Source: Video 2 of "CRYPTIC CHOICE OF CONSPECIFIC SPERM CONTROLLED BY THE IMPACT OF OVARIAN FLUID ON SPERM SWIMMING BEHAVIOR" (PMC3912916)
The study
Atlantic salmon and trout spawn externally and can hybridize. The authors use in vitro fertilizations, sperm competition trials and sperm motility analysis to ask whether the eggs, or the ovarian fluid that bathes eggs and is released at spawning, affect which species' sperm fertilize.

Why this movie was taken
It is one of a pair of representative recordings of salmon (Salmo salar) sperm, one activated in river water and the other in salmon ovarian fluid. This file is most likely the river water one; the frames carry no label to confirm it. Live sperm in a shallow slide well (0.0116 mm deep) under a coverslip were filmed at ×400 under dark field phase illumination in a cold room at 6.5°C. No fluorescent marker is described; sperm appear bright on a dark background. Single field, no printed clock or scale bar. The recording is said to cover 6.7 s, starting 3–5 s after activation.

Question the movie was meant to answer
How do activated salmon sperm move in this medium, and what paths do they follow?

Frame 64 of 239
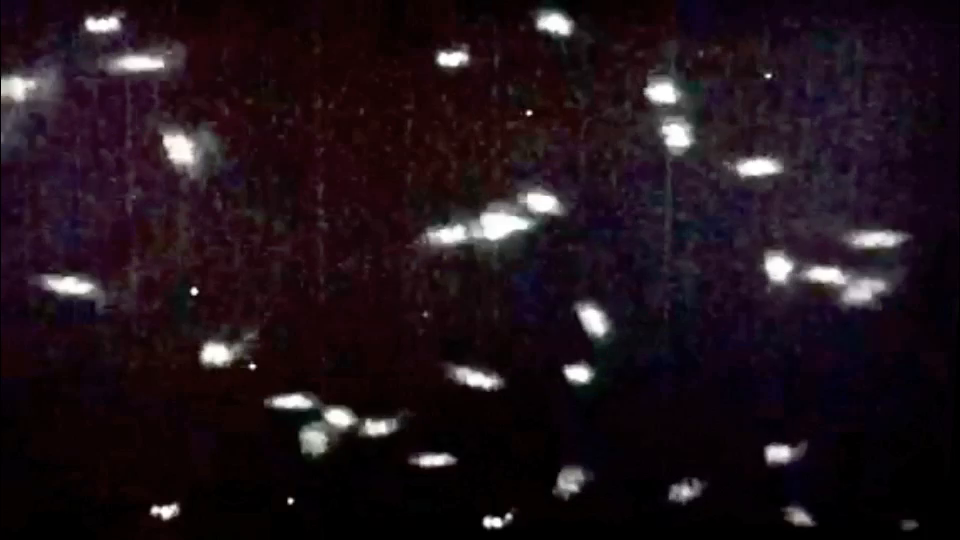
These are Atlantic salmon sperm a few seconds into their single, brief bout of swimming, activated in river water, as the clip's title states. Each cell has a compact head carrying the paternal genome, a short midpiece with mitochondria, and one long flagellum; like other salmonid sperm, it lacks an acrosome and must enter the egg through the micropyle. From other work, high potassium in seminal fluid keeps salmonid sperm still. Dilution at spawning hyperpolarizes the membrane, calcium and cAMP rise, and dynein motors start the axoneme beating. Stored ATP runs down quickly and fresh water stresses the cell osmotically, so motility usually lasts only tens of seconds [PMC8430650]. Ovarian fluid can alter its duration and path, and the paired recordings probe that difference; this is the water condition.

About thirty sperm are scattered singly or in loose groups, with no shared heading obvious. Many heads are drawn into streaks, as expected if they travel during the exposure, but the picture looks stretched sideways, so rounder heads may simply be swimming up or down and are not necessarily slower. Haze beside several heads is probably the beating proximal flagellum; the distal tail is too thin and fast to resolve, and the straight line below one head matches other parallel lines, so is probably a camera artefact. One frame cannot establish speed or path curvature.

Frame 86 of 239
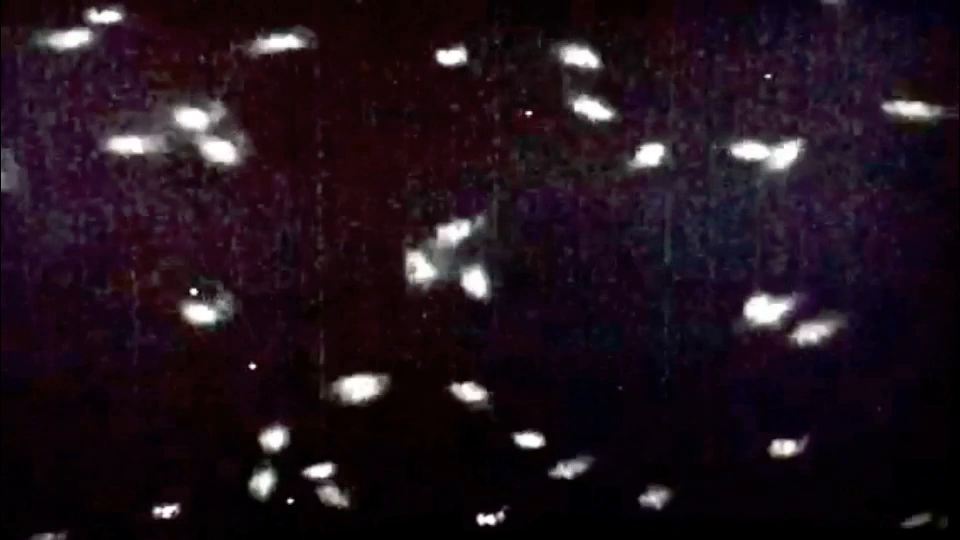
Most of these sperm are swimming hard along strongly curved paths, driven by their own flagella. Within roughly 0.8 s almost the whole field rearranges: many cells sweep half-circles, one in the lower right closes a whole clockwise loop, and one in the upper right nearly closes an anticlockwise one. Asymmetric flagellar beating is the likely cause. In rainbow trout sperm activated in water the flagellar bends are markedly asymmetric and the cells swim in tight circles [PMC8430650], and these salmon sperm behave alike.

A few cells, including one near the top centre and two along the bottom edge, stay put. These probably stuck or unactivated cells act as a built-in control: bulk flow would give the free cells a shared drift, yet they turn in both senses and scatter in different directions. At this scale sperm cannot coast, so continued travel requires dynein in the axoneme to keep spending ATP. The loose groups dissolve and new ones form with different members, so they are chance crossings in a shallow chamber and not agglutination. The stationary top-centre head is also elongated, so head shape is not a reliable sign of speed.

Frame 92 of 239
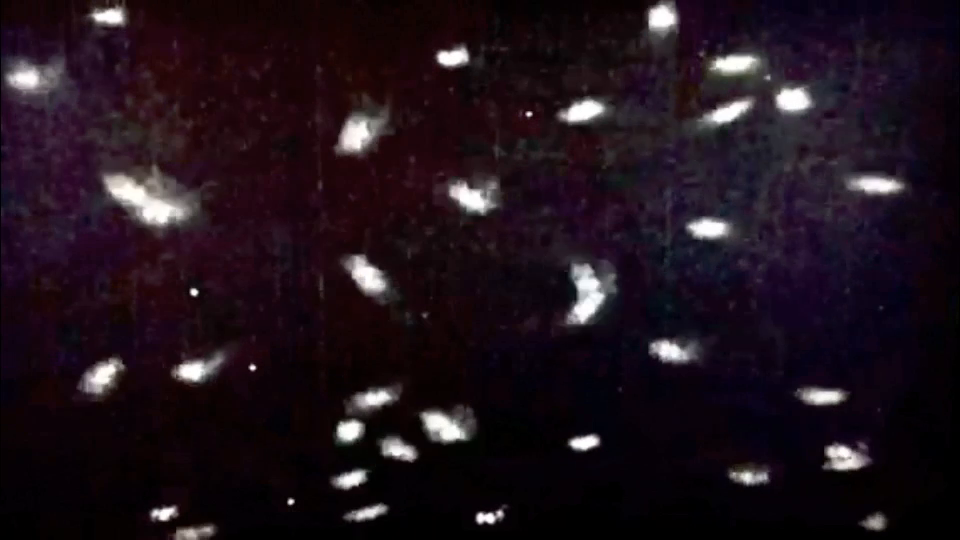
These sperm are swimming in curves, probably because each flagellum beats asymmetrically, bending more to one side than the other. Over roughly 0.23 s the central trio separates along arcs: one sperm heads downward, levels out and starts to climb, its head rotating with its path; its upper neighbour bends clockwise to meet it, making the crescent two overlapping cells, while the third swings from upward to rightward. Identities can be followed over such short steps, and almost every moving cell is turning.

The sperm advance steadily without obvious pauses, so the turning is continuous steering. Both turning senses occur, with the cell below the trio curving anticlockwise. I suspect cells of the same handedness are swimming along opposite walls of the thin chamber. Curving shortens net progress; in rainbow trout, ovarian fluid makes the beat symmetric and the path straight [PMC8430650], which could help sperm reach the micropyle. The top-centre and bottom-edge cells remain fixed, still arguing against flow.

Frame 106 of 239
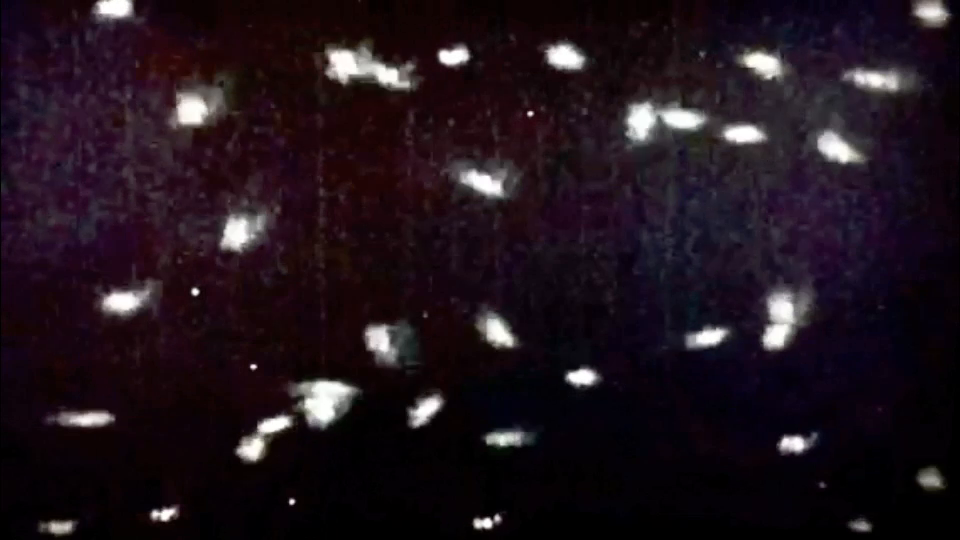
These sperm keep steering hard enough to reverse course within about half a second, so much of their swimming effort returns them near where they began. In about 0.5 s, one central cell heading leftward swings downward and then rightward, its head turning with the path; a smaller-looking cell lower down traces an anticlockwise half-turn only a few head lengths wide. The latter advances at roughly 40% of the former's speed, probably because its flagellum beats more weakly, though partial adhesion to the glass could also slow it.

The turns continue the same way rather than alternating, supporting a sustained asymmetric bend in the axoneme, probably favoured by the low salt of river water. Differences in arc width suggest that beat strength or asymmetry varies between cells. Lower-centre sperm cross and separate again, with no sign of binding or shared travel. The top-centre and two bottom-edge cells stay fixed, and there is no clear population-wide slowing yet.

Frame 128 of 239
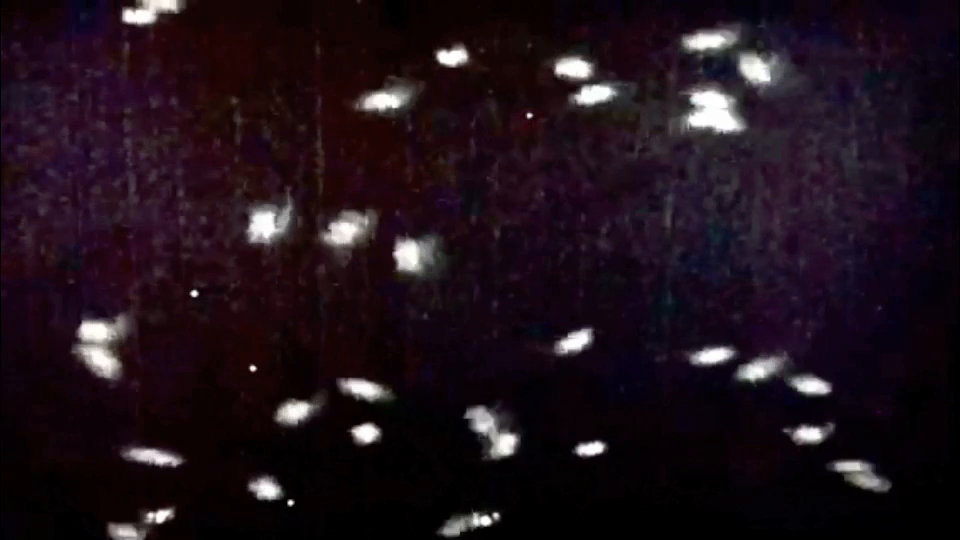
These sperm keep turning long enough to close whole loops. In the lower right, one cell circles clockwise, swinging right, down, left and up, and regains roughly its starting position in about 0.8 s, after a circuit only about two head lengths across. At the lower centre a faster sperm completes an anticlockwise lap in about the same time, and above it a clockwise one nearly does, so neither handedness is special. The small, slow sperm keeps turning anticlockwise, leftward through downward to rightward, carrying its half-turn toward a full circle. Its even progress weakens the adhesion idea: a tethered cell would more likely pivot or jerk, so a weaker beat fits better.

Persistent one-sided bending would make each cell spend ATP for almost no net travel. Some faster sperm sweep wider arcs across the field, though nearly all of them still curve. Around an egg, such looping would search locally but make reaching a distant micropyle less likely. The lower-right loop does not break down, and swimming remains vigorous across the field, so I see no sign of energy exhaustion yet.

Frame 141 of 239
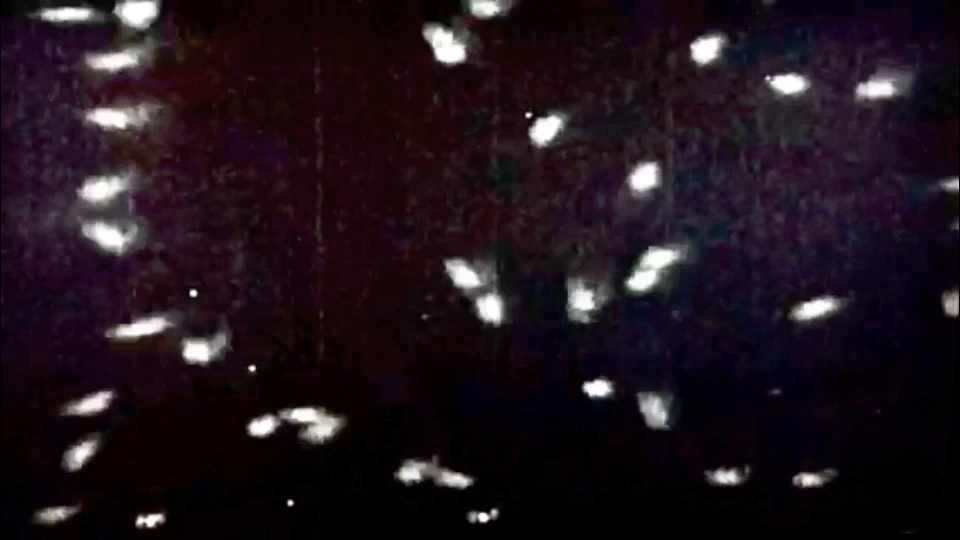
These sperm keep their turning direction from one loop to the next, so the flagellar asymmetry behaves as a stable setting, not a passing correction. Over about 0.5 s the lower-right circler starts another clockwise lap, going right, down and then left at close to its earlier pace. The small, slow sperm continues anticlockwise from rightward through upward to leftward, essentially completing its circle.

In the centre, one sperm of the trio makes a clockwise half-turn, from up-right through rightward to downward. Its neighbour also curves clockwise and meets a cell arriving on an anticlockwise arc; the two overlap and then part, so this is a crossing, with no sign of lasting adhesion.

Fixed handedness fits cells held near opposite walls, but flat-beating sperm lying on opposite faces would look the same. What holds the bend is not visible; in rainbow trout, flagellar calcium stays constant during steady circling and bursts only when a cell changes its turn [PMC8430650]. The top-centre cell remains in place, and steady lap timing suggests that ATP still supports the beat.

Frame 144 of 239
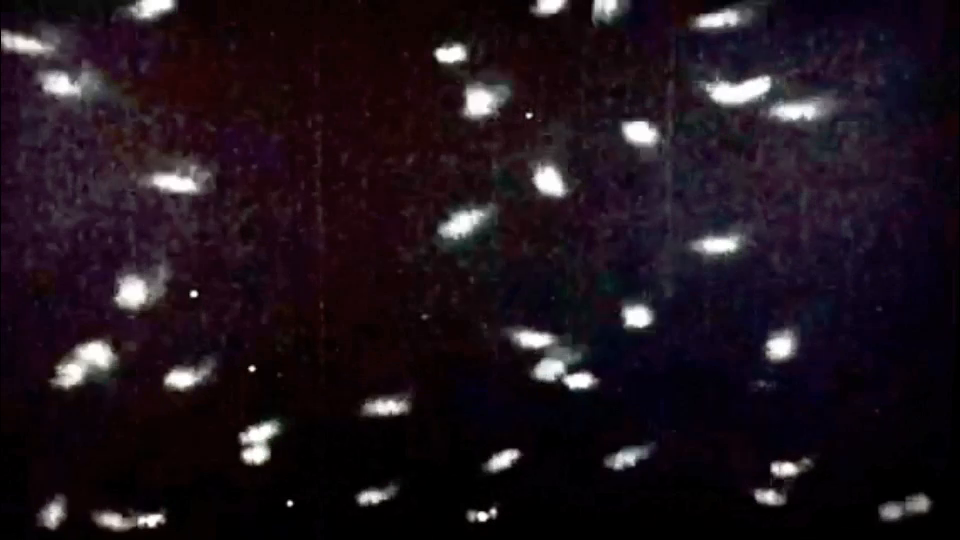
Neighbouring sperm keep their own turning sense even when their heads nearly touch, so each flagellum seems to set its own course. In about 0.11 s, two central pairs come apart: in one, a cell swings clockwise upward while its partner bends anticlockwise to the right; in the other, one levels out rightward while its partner bends downward. Just above, two well-separated anticlockwise cells travel in opposite directions, one down and one up, their heads rotating smoothly by very roughly 50–70°. That fits the 0.8 s laps seen earlier and an uninterrupted asymmetric beat.

A swimmer also slides off the fixed top-centre cell and curves away without dislodging it, so contact looks brief and non-adhesive. Overlapping heads probably pass at different depths. The small, slow sperm continues leftward, covering only about a third of the distance of nearby cells, consistent with a weaker beat. The others show no stalling over this short interval.

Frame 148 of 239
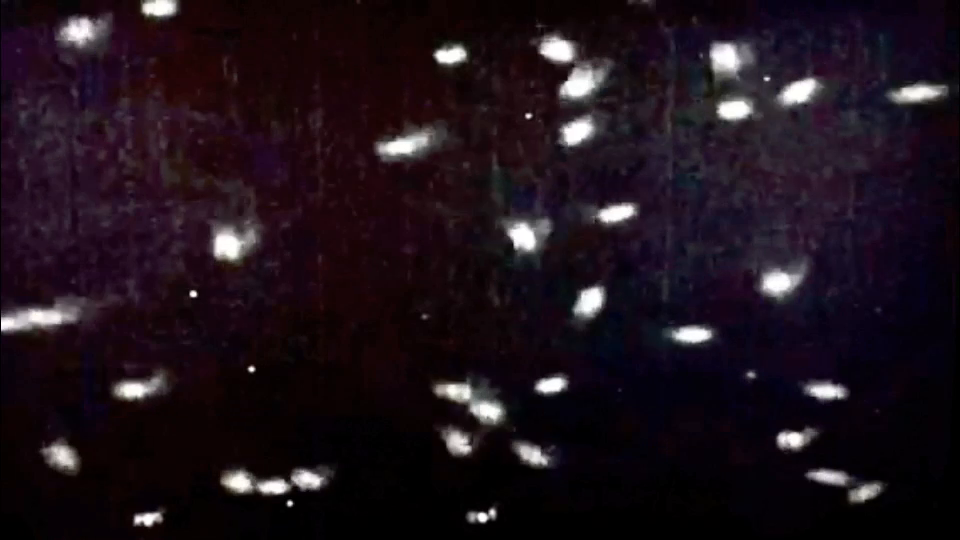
These sperm keep up tight, one-sided steering at roughly 6–8 s after activation, so the flagella still beat strongly with their bias intact. Over about 0.15 s, one central cell turns anticlockwise from steeply downward through rightward to slightly upward, its head rotating by roughly 80°, close to the pace of the earlier 0.8 s laps. To its left, a second anticlockwise cell goes from rightward to upward, while above them a clockwise cell bends from rightward to down-right. Still higher, an anticlockwise cell swings from upward to leftward. These cells point different ways because they are at different points on their loops. A shared flow or attractant would be expected to align them, so intrinsic beat asymmetry fits better.

At the upper right, sperm merge into one bright mass and then separate. Lower down, a chain forms as a leftward swimmer reaches two other cells; such meetings look like passing encounters, not binding. A brief halt shared by every cell is a repeated video frame, so it is not evidence of the beat failing.

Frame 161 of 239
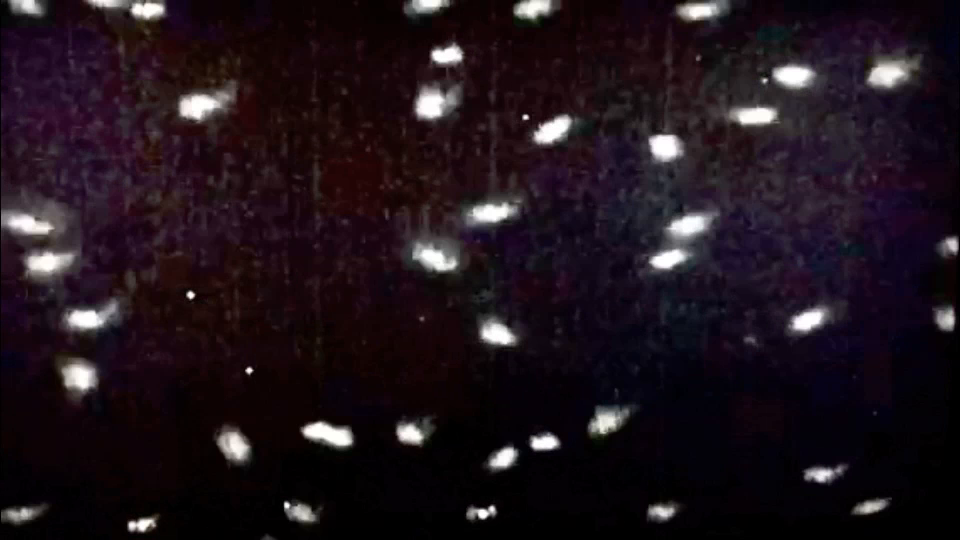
These sperm spend most of their swimming on circling: over about 0.5 s several central cells make half-turns or more, ending no farther from their start than about half the distance they swam. Two turn anticlockwise, one from downward through rightward to upward, the other from rightward through upward to down-left. A clockwise cell goes down, left, up and then right, nearly closing its loop. These rates again fit laps near 0.8 s, so ATP still supports the beat and the dynein bias has not visibly relaxed.

A second clockwise swimmer overlaps the nearly closed looper, then turns more tightly and drops away. Matching handedness does not make them travel together, so I see no cooperation or adhesion. The small, slow sperm begins another anticlockwise lap, from leftward through downward to down-right, at about a third of its neighbours' speed; it has lost perhaps a sixth of its speed since it was first followed, but its course is still regular. Near an egg, such looping would probably limit how many cells reach the micropyle.

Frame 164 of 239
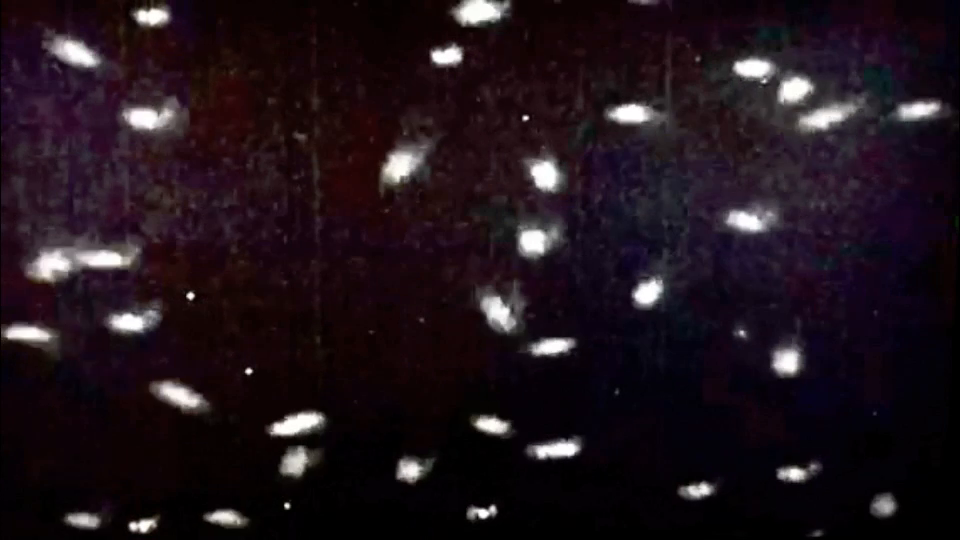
These sperm keep their flagella beating asymmetrically, but how sharply they turn differs from cell to cell. Over roughly 0.11 s, two central clockwise swimmers show this: the upper bends from rightward to steeply downward, about 60°, while the lower travels faster and turns only about 25° toward downward. One anticlockwise cell above them swings from down-left to down-right, and another goes from upward to leftward, each by roughly 60–70°. The sharpest turns look faster than a 0.8 s lap would need, so that figure describes some cells and not the whole population, though so few steps make the rate rough. Differences in how dynein activity is biased along each axoneme probably set how strongly each flagellum bends.

In the lower centre, a leftward sperm runs onto the small, slow one, which is edging rightward on its anticlockwise lap; their heads overlap while a third sperm curves up and away leftward. Whether the overlapping pair separates is not yet visible. Swimming goes on without a stall over these few steps.

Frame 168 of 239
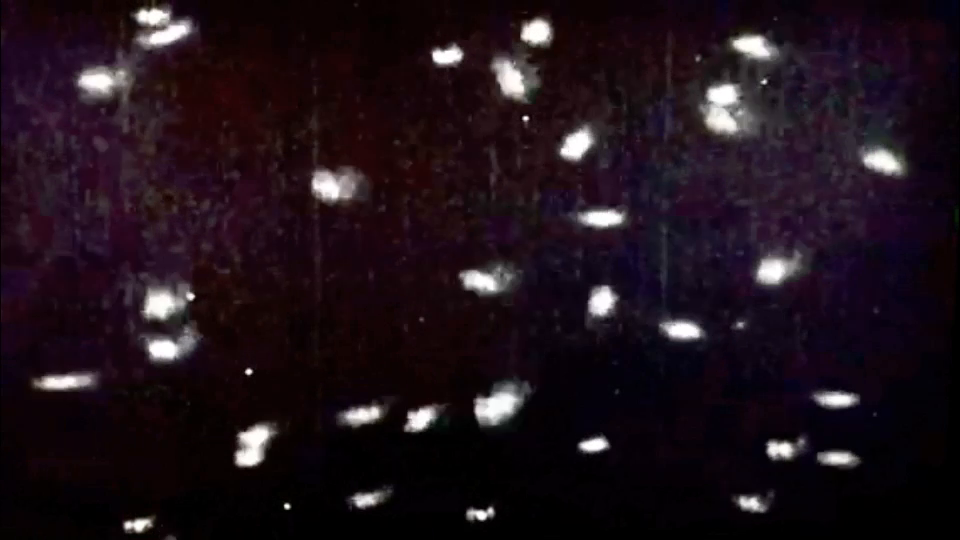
These sperm keep their turning sense through close contact, so the asymmetric beat appears to be set within each cell. The overlapping pair left unresolved in the last note comes apart almost at once: the small, slow sperm edges rightward and slightly upward at roughly a third of its neighbours' speed, while its faster partner swings clockwise from leftward to upward. That partner then runs onto a clockwise swimmer coming down, and their outcome is not yet visible.

Over about 0.15 s, two central anticlockwise cells bend from downward to rightward, roughly 50–80°, while a clockwise one bends from downward to leftward. Near the right edge, an anticlockwise sperm hooks from leftward through downward to down-right, well over 90°, faster than a 0.8 s lap allows. Such variation supports flagellar bias being set differently from cell to cell. The top-centre cell remains still, and the beat continues everywhere else without a break.

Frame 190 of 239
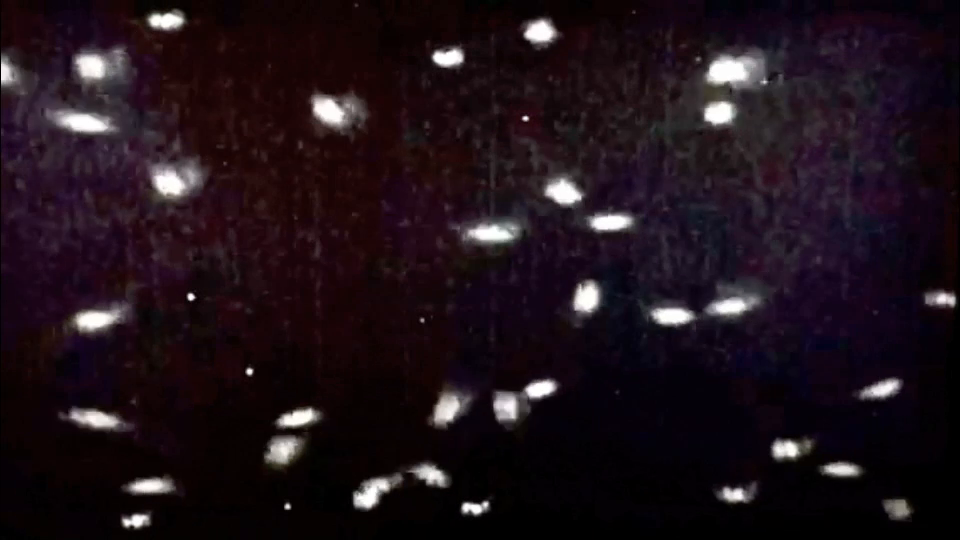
These sperm now close whole loops almost on the spot, so an asymmetric beat turns nearly all their swimming into circling. Over roughly 0.8 s, two central anticlockwise cells go rightward, up, left and down. One regains nearly the same place and heading, and the other slightly overshoots a lap. Just below, another anticlockwise cell also completes a circuit. To its right, an anticlockwise and a clockwise sperm trace overlapping loops, passing close twice without either changing its turning sense.

Their loop centres barely shift, which strengthens the case for a steady bias within each cell, and against drift or a shared attractant. The 0.8 s lap therefore describes several cells of both handedness, although a clockwise neighbour probably circles faster. The small, slow sperm manages only rightward through upward to leftward, consistent with its weaker beat. The merged lower-centre pair also separates.

At about 8–10 s after activation the beat is sustained but no longer at full strength: moving cells cover about a fifth less path per unit time than early in the clip, while laps take about as long, so the loops have tightened. Falling ATP or osmotic stress in the dilute water could both cause this.

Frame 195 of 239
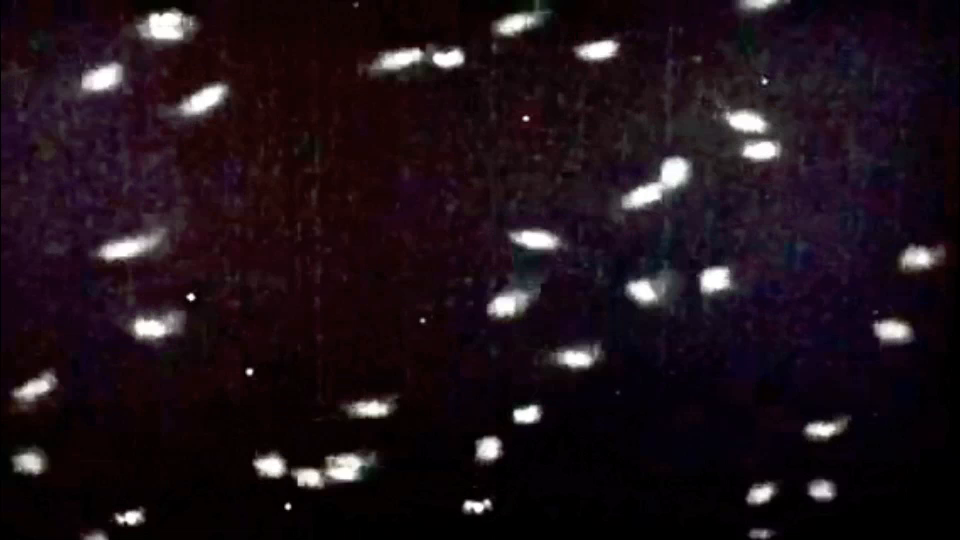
These sperm differ in how tightly they turn while swimming about equally fast, which points to variation in flagellar asymmetry and not in propulsive power. Over roughly 0.19 s, two central anticlockwise cells swing from rightward to upward and from upward to leftward, about 70–90° each. A clockwise neighbour with similar step lengths goes from rightward to down-left, over 100°. The first two still fit laps of roughly 0.8 s; the tighter turner would need nearer 0.6 s, supporting my earlier guess that a clockwise cell circles faster. Differences in how dynein is regulated along each axoneme could set that bias.

To their right, an anticlockwise and a clockwise sperm meet head-on, overlap and part, both now curving upward. Two same-handed pairs move almost together, but this short match may be chance and is weak evidence for coupling. The small, slow sperm creeps from leftward to downward while a clockwise cell brushes past. At about 8–10 s after activation, every moving cell followed here is still swimming.

